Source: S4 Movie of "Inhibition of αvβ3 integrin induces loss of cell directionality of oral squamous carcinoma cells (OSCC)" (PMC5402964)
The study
The authors film human cells moving on fibronectin-coated glass and test what DisBa-01, a recombinant snake-venom disintegrin with an integrin-binding RGD motif, does to migration and adhesion.

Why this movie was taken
To examine migration of SCC25 cells, a highly invasive human oral squamous carcinoma line, transfected to overexpress the β3 integrin subunit (β3-GFP), with and without DisBa-01. Rows: top, control (fibronectin only); middle, 2 µM DisBa-01 in the media; bottom, 2 µM DisBa-01 coated on the substrate with fibronectin. Left column: transmitted light, labelled DIC, although the methods describe phase microscopy (10x objective). No fluorescence is shown, so transfected cells cannot be told apart here. Right column: manual tracks of selected migrating cells; the meaning of the grey shades is not stated. One frame every 10 min for 8 h; the printed clock runs from 00:00 to 08:00 (h:min). No scale bar.

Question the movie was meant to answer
How do β3-overexpressing cells move, in speed and path, in each of the three conditions?

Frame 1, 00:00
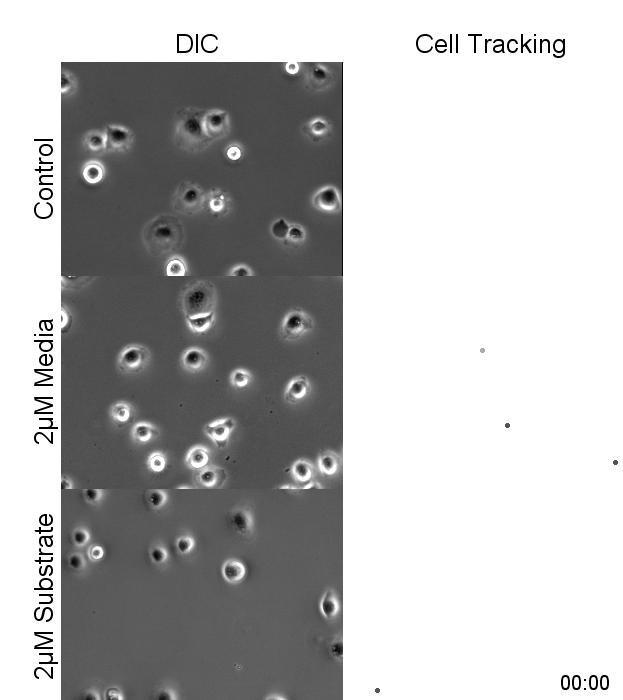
These are oral carcinoma cells that crawl by gripping fibronectin through integrins. In adherent cells generally, αvβ3 and α5β1 bind fibronectin's RGD motif and couple through talin to actin. Actin polymerisation pushes a lamellipodium forward, new adhesions hold it, and myosin contraction pulls up the body as rear adhesions release. Speed therefore depends on balanced grip and release, while persistence depends on keeping one dominant front. Extra β3 should shift that balance. DisBa-01 carries its own RGD motif, so in solution it should compete with fibronectin for integrins, but fixed to the glass it could also act as a foothold, which makes the two treatments different tests.

At the start, the cells have attached to varying degrees. Several control cells have flattened into broad, thin lamellae around a dark, thicker centre, while others remain round with the bright phase halo of tall, weakly spread cells. With soluble DisBa-01 most cells are compact with narrow skirts, although one is well spread, so adhesion is not abolished. On coated DisBa-01 most are small and compact, with little visible lamella. This suggests reduced spreading, but time since plating or field choice could contribute. Few cells look clearly polarised, and the tracks are only starting points, so speed and path are still unknown.

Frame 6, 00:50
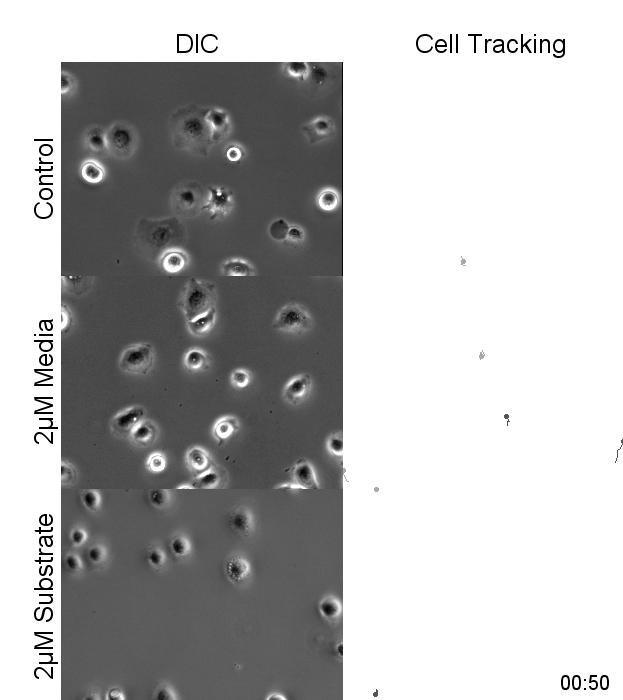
Cells in all three rows are still building their grip, and most are spreading more than travelling. In control, already flat cells push their lamellae wider and one becomes angular, probably because actin advances between a few stronger adhesion sites. Another control cell goes the other way, rounding into a bright sphere, which could be mitotic rounding or loss of adhesion.

Soluble DisBa-01 does not block this process: several compact cells flatten, and one loses its halo and elongates. That weakens the idea of a lasting spreading defect in this row; integrins not occupied by DisBa-01, possibly α5β1, may supply the grip. One neighbour instead pulls in its angular extensions, rounds up and leaves a thin tail. The longest path so far also belongs to a DisBa-01-treated cell, moving about one body length toward the field edge, while the other tracked cells mostly jitter locally.

On coated DisBa-01, two bright round cells lose their halos, so they are settling, but broad lamellae remain scarce.

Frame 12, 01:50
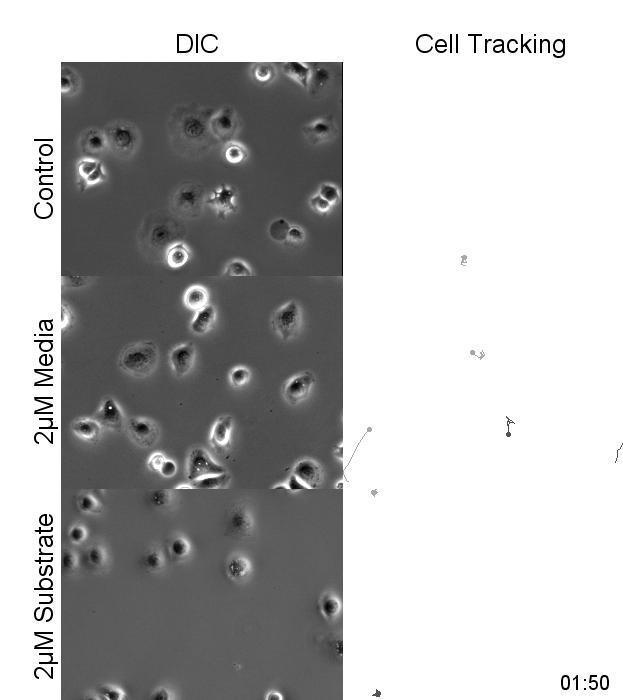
Two control cells divide, so at least some of the bright spheres there were mitotic rather than failing to adhere. One splits by 01:00, and the other elongates and becomes a pair by 01:20. Both pairs then lose roundness as they re-spread, presumably by rebuilding integrin adhesions, though the first pair stays pressed inside one common outline. The other flat control cells stay nearly in place. The angular one relaxes into a smooth disc, so its edge is still active but no single front dominates.

With soluble DisBa-01, a small round cell that never spread pushes out a smooth, dark bleb at 01:10 that keeps swelling, which suggests membrane failure and death. One control body already looked like this at 00:00, so the drug need not be the cause. Another cell enters from the side and crawls inward more than a body length on a fairly straight path, while one repeatedly changes its long axis without getting far. The rounded cell with a tail spreads again and elongates, so its detachment was partial and reversible. A well-spread cell rounds up in about 20 min, probably for mitosis, though drug-induced detachment remains possible.

Cells on coated DisBa-01 remain compact and almost stationary. A control track follows a cell that stays round, so it is a poor measure of crawling.

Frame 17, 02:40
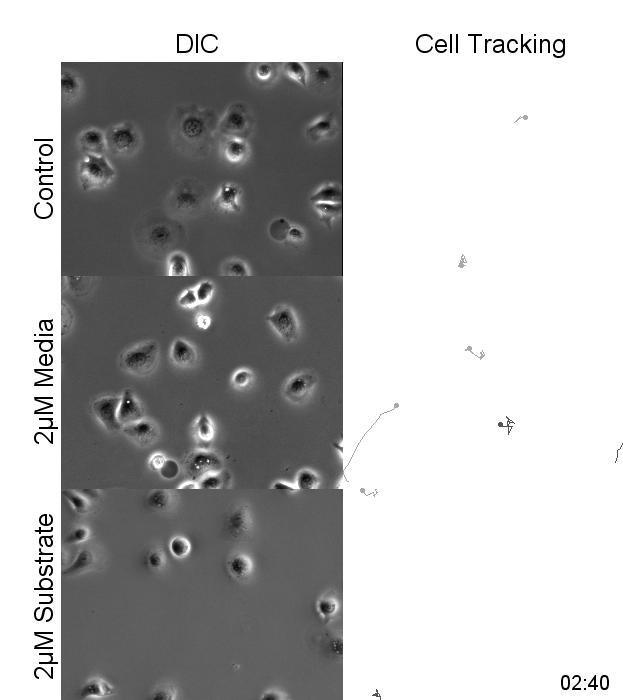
Soluble DisBa-01 does not block division: a rounded cell cleaves between 02:10 and 02:20, and its daughters are elongating by 02:40. This is the cell seen rounding earlier, so that rounding was mitotic. Its neighbour abruptly becomes a blebbed, shrinking ball at 02:10, more like apoptosis. It is the second dying-looking cell in this row, after the one with the swelling bleb, but two cells cannot prove a drug effect.

The fast crawler in that row slows after meeting another cell and broadens against it, perhaps through contact inhibition of locomotion. Nearby, a stretched cell snaps into a ball within 10 min and then elongates again, as expected when adhesions yield to myosin tension and then re-form.

In control, the first pair of sisters loses the bright cleft between them, and by 02:30 one lamella surrounds a single dark centre. They have probably fused back after incomplete cytokinesis, though one could be lying over the other. The second pair still flattens side by side across a sharp boundary. The large flat cells stay put, their broad grip lacking one dominant front. The tracked round control cell briefly elongates and shifts, so it is not inert.

On coated DisBa-01, two cells near one edge elongate and shift, one drawing out a tail. Another rounds up, possibly for mitosis.

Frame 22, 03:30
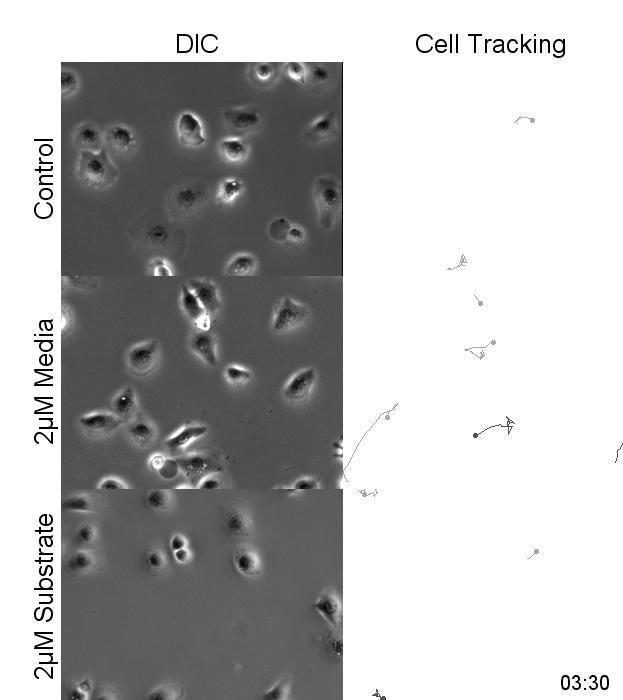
A large, flat control cell gives up its broad grip within about 20 minutes. At 03:20 its lamella is pulling back from the side facing its neighbour, and by 03:30 the cell is compact, elongated and haloed. Myosin tension has probably outpulled adhesions along that side, perhaps triggered by contact or by approaching mitosis. A wide lamella is therefore reversible even without drug; another flat cell remains broad. The second pair of control sisters, still split by a bright boundary at 02:50, is one spread cell with one dark centre by 03:00, so this cleavage too has probably regressed, although the pair lies at the field edge.

With soluble DisBa-01, the fast crawler loosens its broad contact with the cell it met by about 03:00 and elongates, keeping only a tip in touch, while its track turns back. This fits contact inhibition of locomotion. The cell that had snapped into a ball now travels roughly a body length in one main direction, and another cell reverses course. The new daughters spread as two distinct cells, so enough integrin grip remains to support spreading and steering.

On coated DisBa-01, the rounded cell divides by 03:20, confirming mitosis. Another cell becomes angular and spreads, but the newly tracked cell moves little.

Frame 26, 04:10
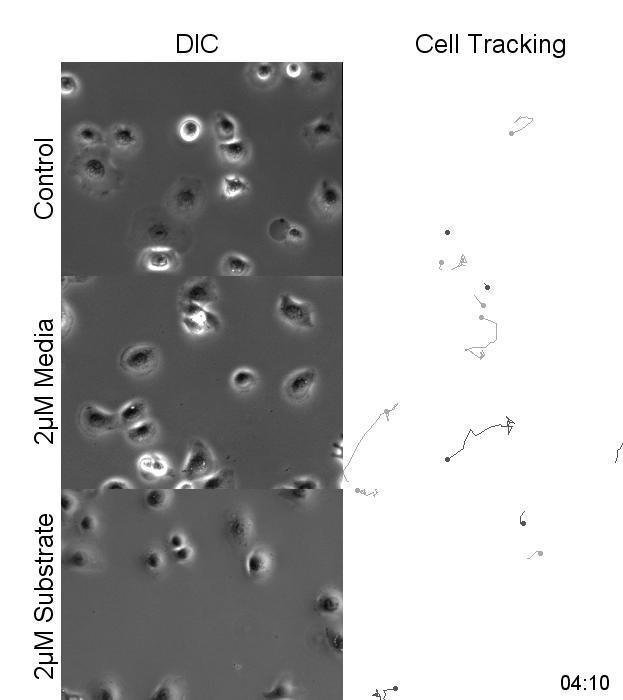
Contact and division, as well as grip, are now shaping movement. In control, the flat cell that gave up its lamella becomes a bright sphere by 03:40 and stays round, so mitotic rounding now explains that retraction better than contact-triggered contraction, although it has not cleaved. A tracked control cell reverses and presses along its neighbour as it moves back. The formerly round tracked cell has come in from the field edge and spreads up to the edge of the flat cell.

With soluble DisBa-01, the cell that earlier snapped into a ball keeps crawling until it reaches the dead-looking cell with the swollen bleb, then rounds up against it. The bleb is gone from view by 04:10: perhaps it burst, was covered or was engulfed. The cell that had turned back joins the two new daughters and the blebbed ball beside them. The former fast crawler swings its long axis and extends back to its neighbour, so its contact avoidance was at most temporary.

On coated DisBa-01, the daughters barely separate and the angular cell compacts. The tracked cells creep only a fraction of a body length, probably through weak or short-lived protrusions.

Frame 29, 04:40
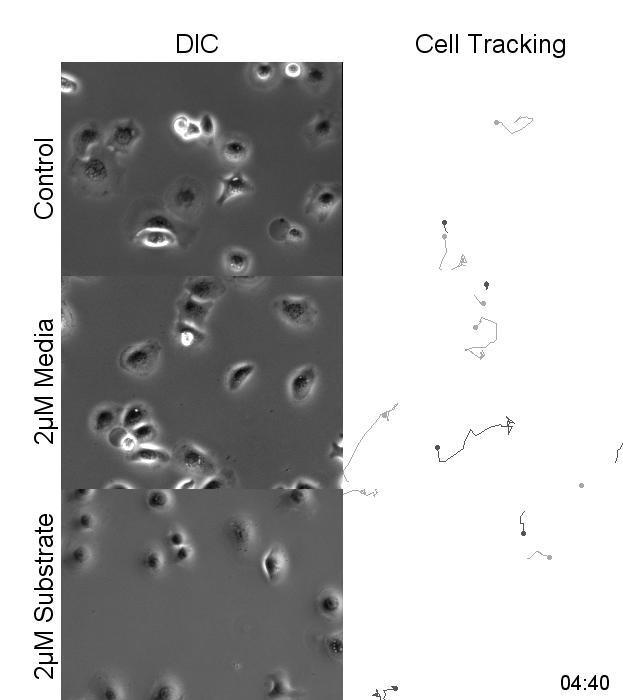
Contact and division still steer these cells. In control, the bright sphere cleaves between 04:20 and 04:30, confirming that mitosis, not failed adhesion, had rounded it. A tracked cell leaves its neighbour and crawls about a body length to the new daughters. The formerly round, haloed cell advances broadside onto the flat cell's lamella, and the flat cell's centre shifts ahead of it, perhaps pushed or retreating. A compact control cell re-spreads with a long tail, so control cells can polarise too.

With soluble DisBa-01, the tracked cell slides off the dead cell by 04:20 and later elongates beside it, so its rounding was temporary. The bleb reappears on the other side of the corpse: it had been covered, not burst or engulfed. The corpse, fixed in place until touched, has turned and shifts about a body length toward the cluster, so live cells are probably dragging or pushing it. The former fast crawler extends, then retracts, with little net movement.

On coated DisBa-01, one cell becomes a spindle and creeps sideways and another grows pointed extensions, so grip and polarity are possible there, but the daughters stay together and most displacements remain short.

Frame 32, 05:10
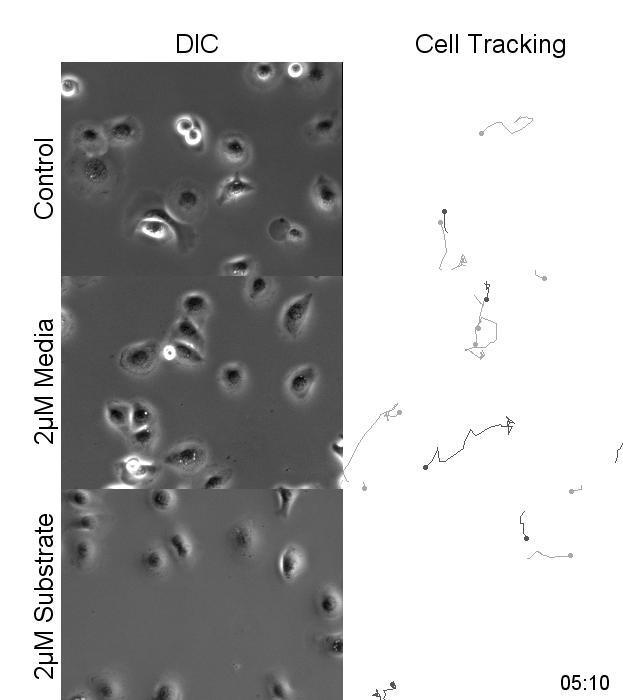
Contacts between cells are now transmitting movement. With soluble DisBa-01, the tracked cell beside the dead cell contracts into a haloed body, then flattens around it as the pair leaves the cluster, so adhesion to the corpse probably lets the live cell tow it. Engulfment is not shown. Three touching cells, the two daughters and the cell that joined them, advance in file by up to a body length. They carry the ball that blebbed at 02:10, a second corpse being moved by the living. A broad cell compacts, then elongates into a point, while a nearby spindle retracts to a disc, losing its polarity. The drug in solution therefore still permits both traction and repolarisation.

In control, the haloed cell and the dark-centred cell ahead of it shift together by about half a body length, fitting pushing or coordinated retreat. The new daughters are still round some 40 minutes after cleavage, so re-spreading is slow there.

On coated DisBa-01, the sisters from 03:20 lose the bright gap between them after 05:00 and become one dumbbell-shaped body, so their cleavage has probably regressed. One spindle keeps gliding broadside for nearly a body length, showing that persistent movement is possible. Most others barely travel, and the pointed cell loses its extensions.

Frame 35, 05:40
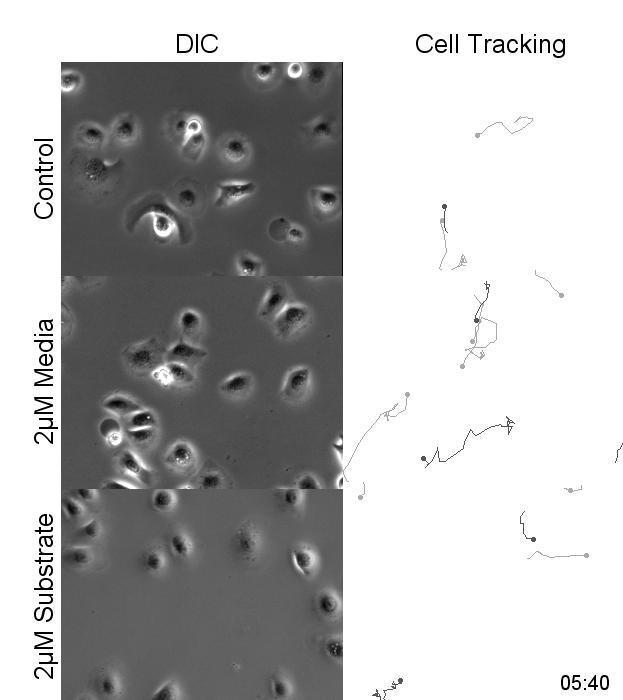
Cell-cell contacts are being made and broken here, and grip reorganises faster than most cells travel. With soluble DisBa-01, the bleb-bearing corpse and the live cell beside it part by 05:20. The bleb reappears against the cluster, so their attachment was brief and towing is less certain. The former fast crawler swings its long axis along the cluster's edge and shifts about half a body length. The three-cell file advances almost another body length, and the corpse it carries becomes lobed. The two daughters in the file stay joined only at a narrow point, perhaps an uncut cytokinetic bridge. The disc re-elongates into a spindle, and a newcomer crawls nearly a body length until it abuts a cell that has lost its point, so the soluble drug still permits both repolarisation and travel.

In control, one daughter finally flattens while its sister stays round. The dark-centred cell bends its lamella into a crescent around the haloed cell, both creeping only slightly.

On coated DisBa-01, the gliding spindle compacts but keeps its heading for another half body length. A tailed cell draws in its tail by 05:40, probably as rear adhesions release. The merged sisters stay one small body, and most others barely travel.

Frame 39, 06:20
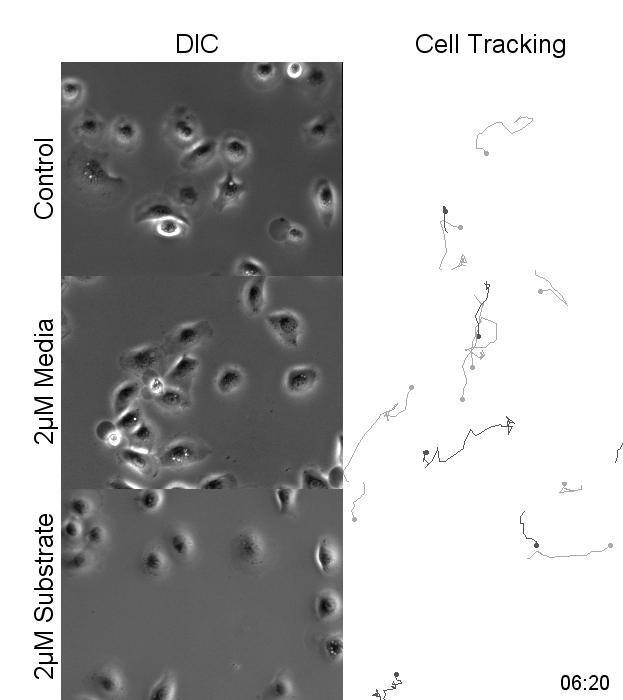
Contacts are redirecting cells, while a control division comes undone. The last round control daughter flattens between 06:10 and 06:20, nearly two hours after cleavage. It leaves two dark centres side by side under one lamella, with no boundary between them, so the sisters have probably joined into one binucleate cell. The tracked cell beside them elongates and turns away. The crescent cell narrows its lamella as the haloed cell slides sideways and rounds.

With soluble DisBa-01, a tracked cell presses on its neighbour until 05:50, then reverses. By 06:10 it pulls out a thin tail still joined to that neighbour, and by 06:20 they have almost parted. This fits contact inhibition of locomotion: the front probably collapses at contact and re-forms elsewhere. Cluster cells shift up to a body length toward the file, whose leader swings to point at them. The corpse beside that leader inflates smooth blebs by 05:50 and lags behind, so it is hardly being carried now. A nearby disc spreads into a broad spindle.

On coated DisBa-01, the gliding cell holds its heading for most of another body length. One edge cell also crawls nearly a body length before compacting, but most others barely travel.

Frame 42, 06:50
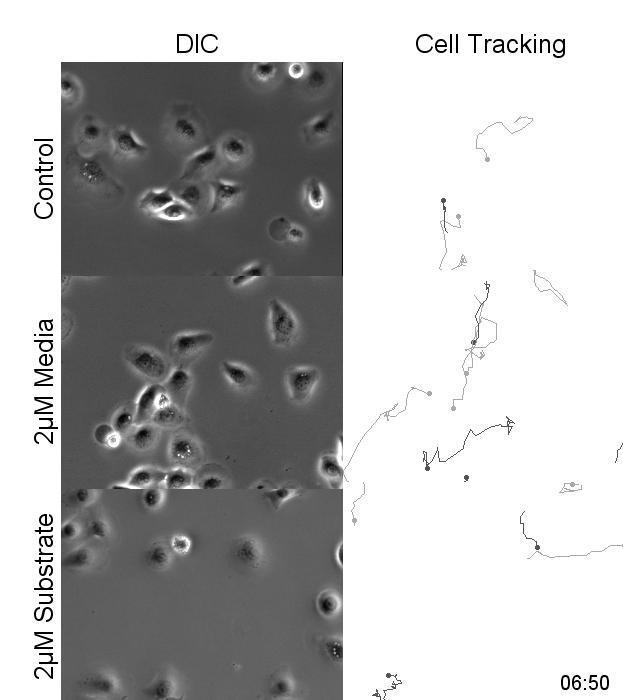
Several cells release grip and rebuild it within this half hour. In control, a disc-shaped cell contracts at 06:30, then elongates and is pointed by 06:50, probably as myosin pulls in weak edges before actin builds a new front. The haloed cell stretches alongside the former crescent cell, and both shift a fraction of a body length until they meet the small flat cell that lay ahead of them. The rejoined sisters spread a wider lamella with one lobed dark centre.

With soluble DisBa-01, the cell that reversed after contact keeps its new heading and leaves the field, while its neighbour repolarises too. The broad spindle returns to a disc, another disc becomes pointed, and a tracked cell presses up to the lobed corpse, hiding its bleb. The drug has blocked neither polarity nor travel.

On coated DisBa-01, the body formed by the sisters that cleaved at 03:20 becomes a rough, bright ball by 06:30 and stays so. Its blebbed surface only three hours after cleavage suggests dying, perhaps after failed cytokinesis, rather than a new mitosis. The persistent glider exits, so its full path goes unmeasured. Most others barely travel.

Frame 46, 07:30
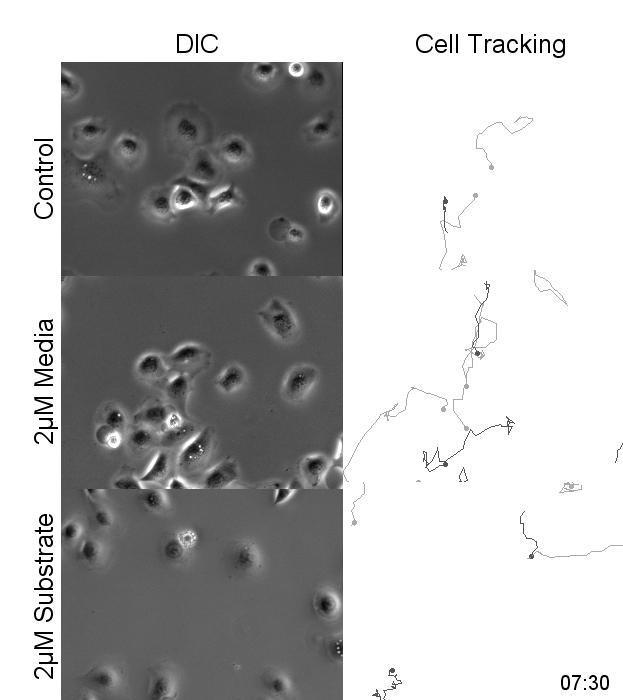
Cells keep switching fronts, and in control a partnership ends. The haloed cell slides about a body length past the former crescent cell and squeezes over the edge of the small flat cell, narrowing it, while the crescent cell stays put and flattens. They were probably not a stable pair. The pointed control cell stretches until 07:10, then relaxes to a disc, losing its front. The rejoined sisters remain one broad cell.

With soluble DisBa-01, one pointed cell reverses its tip by 07:00, turns oblique by 07:20 and compacts by 07:30. Competing protrusions probably replace one another before adhesions stabilise any front. The broad disc contracts, whereas the vesicle-rich disc stretches into a spindle. The lobed corpse shifts about half a body length together with the tracked cell pressed to it, so it is being pushed or carried again.

On coated DisBa-01, the rough ball has not cleaved an hour after rounding and looks more bubbly, which favours death over mitosis. Its neighbour creeps up against it; other displacements remain short.

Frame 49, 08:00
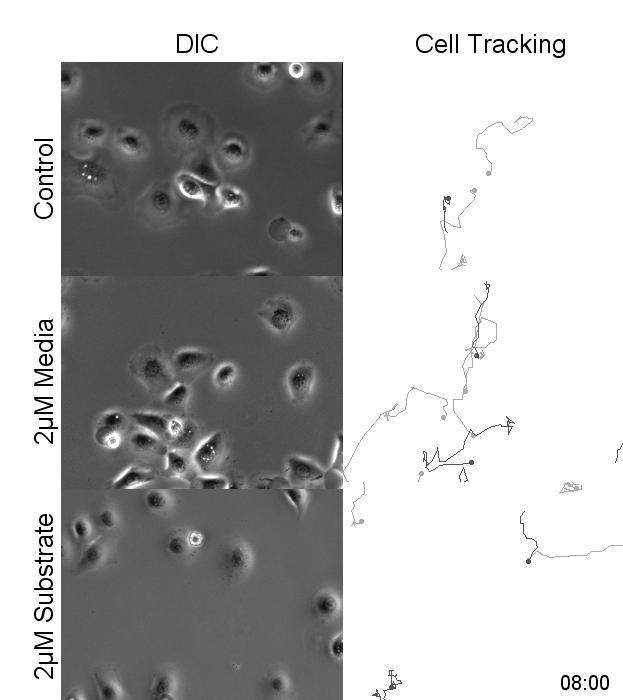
The system ends without settling: cells in every condition are still exchanging grip for polarity. With soluble DisBa-01, one compact cell spreads a broad lamella by 07:50 while a pointed neighbour rounds up with a halo, so adhesion remains dynamic, and whether that rounding is mitotic is unknown. A tracked cell that had gone back and forth now crawls steadily for about a body length, and another stretches into a spindle against the lobed corpse.

In control, the former crescent cell spreads into a wide thin disc, a small angular cell contracts, and the haloed cell elongates along its neighbours, gaining little ground.

On coated DisBa-01, the rough ball shrinks without cleaving, strengthening the case for death. Two cells grow pointed extensions but barely travel.

Overall, these fields show the longest, most winding paths with soluble drug. Median track speed there is about a quarter above control, while on coated drug it is about a quarter below, apart from the glider and a slower cell that crept about one and a half body lengths after 03:40. Soluble DisBa-01 may loosen over-strong β3 grip and coated drug may hold cells, but with four to six tracks per condition and different crowding that remains a guess.

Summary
These carcinoma cells crawl by gripping fibronectin through integrins, pushing an actin-driven front forward and contracting with myosin as rear adhesions release. At 00:00 many were compact or round, although several control cells were already broad and flat. By 00:50 cells in every condition were settling or spreading. Control cells often stayed broad without one dominant front, whereas cells in soluble DisBa-01 elongated, retracted and re-formed fronts repeatedly. Most cells on coated DisBa-01 stayed compact.

Division interrupted grip and was often not completed. Control cells cleaved around 01:00, 01:20 and 04:20–04:30, and a coated-drug cell by 03:20, yet each pair of sisters later became one body (by 02:30, 03:00, 06:20 and 05:10). Only the soluble-drug daughters from 02:10–02:20 stayed two distinct cells. Contact redirected some cells, as when soluble-drug neighbours parted by about 06:20, while others moved in file (05:10–05:40). One coated-drug cell glided steadily from about 04:40 and left the field around 06:50. Dying-like cells appeared with soluble drug at 01:10 and 02:10, and the rejoined coated-drug sisters turned into a rough, shrinking ball from 06:30; a ballooned body was already present in control at 00:00. At 08:00 cells were still remodelling.

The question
Partly. Control cells showed short to moderate, turning paths, and some large flat cells barely travelled. Cells in soluble DisBa-01 made the longest winding paths, with fast runs, pauses and reversals (02:40, 04:40, 08:00). Most cells on coated DisBa-01 jittered or crept, but one travelled nearly straight (net distance almost nine tenths of its path), so coating does not prevent persistent migration. Median track speed was about a quarter above control in soluble drug and a quarter below it on coated drug. In the companion movie of the carcinoma cells not described as β3-transfected, the longest paths were in control and both drug rows mostly jittered, so added β3 may change the response. Drug effects remain unsettled: there is no scale bar, tracks are few (four to six per condition), selected and unequal in duration, crowding differs, and β3-GFP cells cannot be identified.

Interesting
1. The coated-drug glider moved perpendicular to its long axis (04:40–06:20), resembling fish keratocyte migration. A wide front may be stabilised by ligand on the glass. The motion is clear, but the mechanism is a guess from one cell. Image actin and β3-GFP, varying coating density.

2. All three control cleavages and the coated-drug one ended with the sisters under one outline, the 04:30 pair with two dark centres side by side (06:20). This looks like cytokinesis failing after furrowing, which would make large, flat, binucleate cells. In other cells, losing β1 or α5 integrin makes sisters fail to separate or fuse back (PMC4571092, PMC3742740), so altered integrin balance is one guess. However, two of four control pairs examined in the companion movie also rejoined, so the line itself may be prone to it. Overlap is not excluded, and one soluble-drug division cannot show rescue. Stain nuclei, membrane and midbodies over many divisions.

3. With soluble drug, live cells pressed against two dying-looking cells and moved them (04:40, 05:10, 07:30). MFG-E8 binds exposed phosphatidylserine and, through an RGD motif, αv integrins (PMC6901335); DisBa-01 might compete with such a bridge, so simple pushing or other adhesion is possible. Contact and displacement are clear; death and engulfment are unproven. Use annexin V, confocal imaging and MFG-E8 or β3 blockade.

